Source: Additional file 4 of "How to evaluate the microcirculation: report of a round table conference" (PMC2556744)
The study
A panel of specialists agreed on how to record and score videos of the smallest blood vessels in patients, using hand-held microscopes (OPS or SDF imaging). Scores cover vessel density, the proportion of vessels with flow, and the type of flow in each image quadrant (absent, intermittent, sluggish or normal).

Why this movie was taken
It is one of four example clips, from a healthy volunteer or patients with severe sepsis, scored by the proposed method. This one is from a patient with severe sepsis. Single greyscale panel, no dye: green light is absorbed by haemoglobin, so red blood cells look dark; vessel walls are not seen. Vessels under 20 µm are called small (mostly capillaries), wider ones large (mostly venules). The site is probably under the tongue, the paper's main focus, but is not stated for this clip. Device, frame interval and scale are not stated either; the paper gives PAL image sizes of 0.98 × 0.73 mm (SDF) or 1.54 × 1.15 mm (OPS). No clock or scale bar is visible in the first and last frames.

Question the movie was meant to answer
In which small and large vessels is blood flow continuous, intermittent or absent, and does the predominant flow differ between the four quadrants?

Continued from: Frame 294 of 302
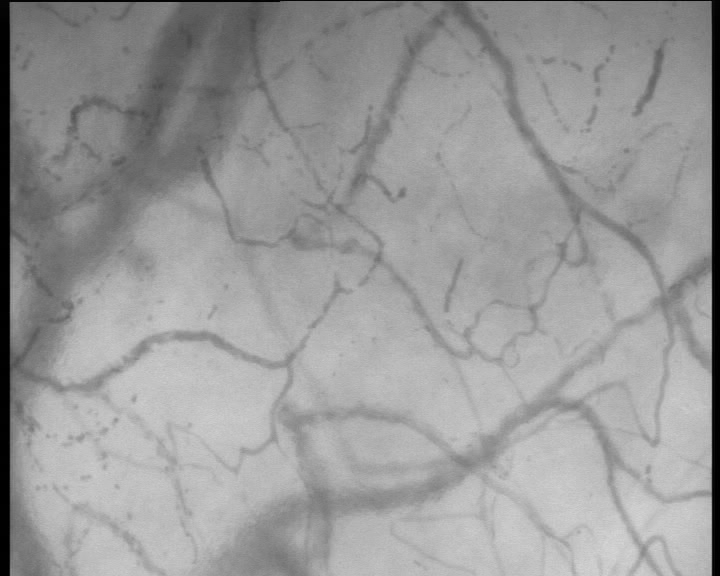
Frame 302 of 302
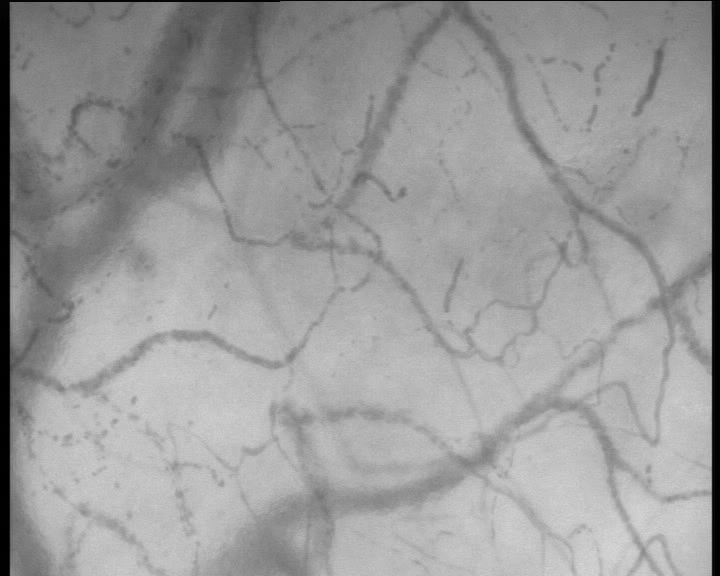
The kinked lower-left capillary delivers red cells in separate trains toward the left winding vessel's fork. A cell-poor gap opens in it, travels up the lower branch and leaves the stretch just below the fork almost empty, while a short column passes the junction behind it and a longer one refills the path. This supports the upward flow I inferred at frame 206, though whether the gap goes on into the winding vessel or the stem is not clear.

Left of centre, the packed front creeps a little farther over the deep trunk, and the loop ahead turns beaded. One triangle limb regains cells as another breaks.

The dense upper-right and isolated central columns never moved during the recording, nor did a short hooked segment near the upper left large vessel. Larger vessels kept flowing, with plasma gaps passing through. Small-vessel flow differs by region: stopped and inching columns are most obvious at upper right, though moving capillaries lie among them; flow is sluggish at upper left, mixed at lower left and fast with uneven cell supply at lower right. That mixture fits septic heterogeneity, but its cause is not visible.

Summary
This septic microvascular bed delivers red cells unevenly: stopped, near-stopped, creeping and fast small vessels lie close together, while larger vessels keep flowing. No clock or frame interval is given, so times are frame numbers. A dense upper-right column, an isolated central column and a short hooked segment never moved from frame 1 to 302. Left of centre, red cells crept from the central network over the deep trunk into a capillary loop, in repeated trains (frames 56, 90, 187, 264, 294). Moving plasma gaps showed the routes. A lower branch feeds the left winding vessel outward and the stem to the central triangle (frames 187–206). The fine network drains two ways, to the right vessel and to the diagonal (frames 136–171). The zigzag drains up into the right vessel, a collecting venule (frames 109–144). Near-stopped cells rocked together about every 14 frames, probably with the heartbeat; the fixed columns did not. Slow pale bodies on venule walls are probably rolling leukocytes. Sepsis is known to cause such heterogeneity, but its mechanism is not visible here.

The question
Largely answered, without a formal score. Every sharply seen large vessel that could be followed kept one direction throughout, so flow there is continuous, with uneven cell supply; the blurred deep trunks could not be tested. Among small vessels, the moving gaps are mostly changes in cell supply, not stops in flow. Upper right is the most mixed: the dense and hooked segments have absent flow, the beaded rows only rock and inch along, one loop limb loses its red-cell flow briefly (frames 144–168, 231–249), and other capillaries keep moving. The isolated column, near the centre, is also stopped. Upper left is mainly sluggish but continuous. Lower left mixes fast branches with one row that barely advances. Lower right flows fast and continuously, carrying plasma gaps. Flow therefore differs between quadrants, but which type predominates at upper right and lower left depends on how vessels are counted.

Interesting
1. In the loop left of centre, cells moved about 3 pixels per frame in the approach to the favoured limb but only about 0.2 in the other limb, where they mostly rocked. The inequality is certain, its cause open: higher resistance or nearly equal pressures at both ends. Velocity and linear density measured in each limb over a longer recording would test it.

2. The pulse separates two kinds of stasis. Beaded rows rock with it, so they still connect to the circulation, while the dense, hooked and isolated columns do not move at all. Local plugging or cells outside a perfused path are likelier for these than a simple loss of pressure gradient. Stasis is very likely, its cause open. In an animal model, labelled plasma, platelets and leukocytes would distinguish these.

3. Pale bodies crawled along the walls of the right vessel, the oblique venule and the lower-right side branch at about half a pixel per frame, over thirty times slower than the gaps measured in the side branch. Rolling leukocytes are likely; they look like this and are more numerous in septic shock than in uninfected patients (PMC6164176). Whether they cause the brief closures of the loop limb is a guess. Labelled leukocytes in an animal would test it.

4. Vessel length visible over the whole recording is roughly a sixth to a third greater than in any short stretch, and one fine capillary carried cells early, emptied by about frame 135 and carried them again after 180. Some unseen capillaries are therefore probably open but plasma-filled, so single images underestimate density. A plasma tracer in animals would test this.

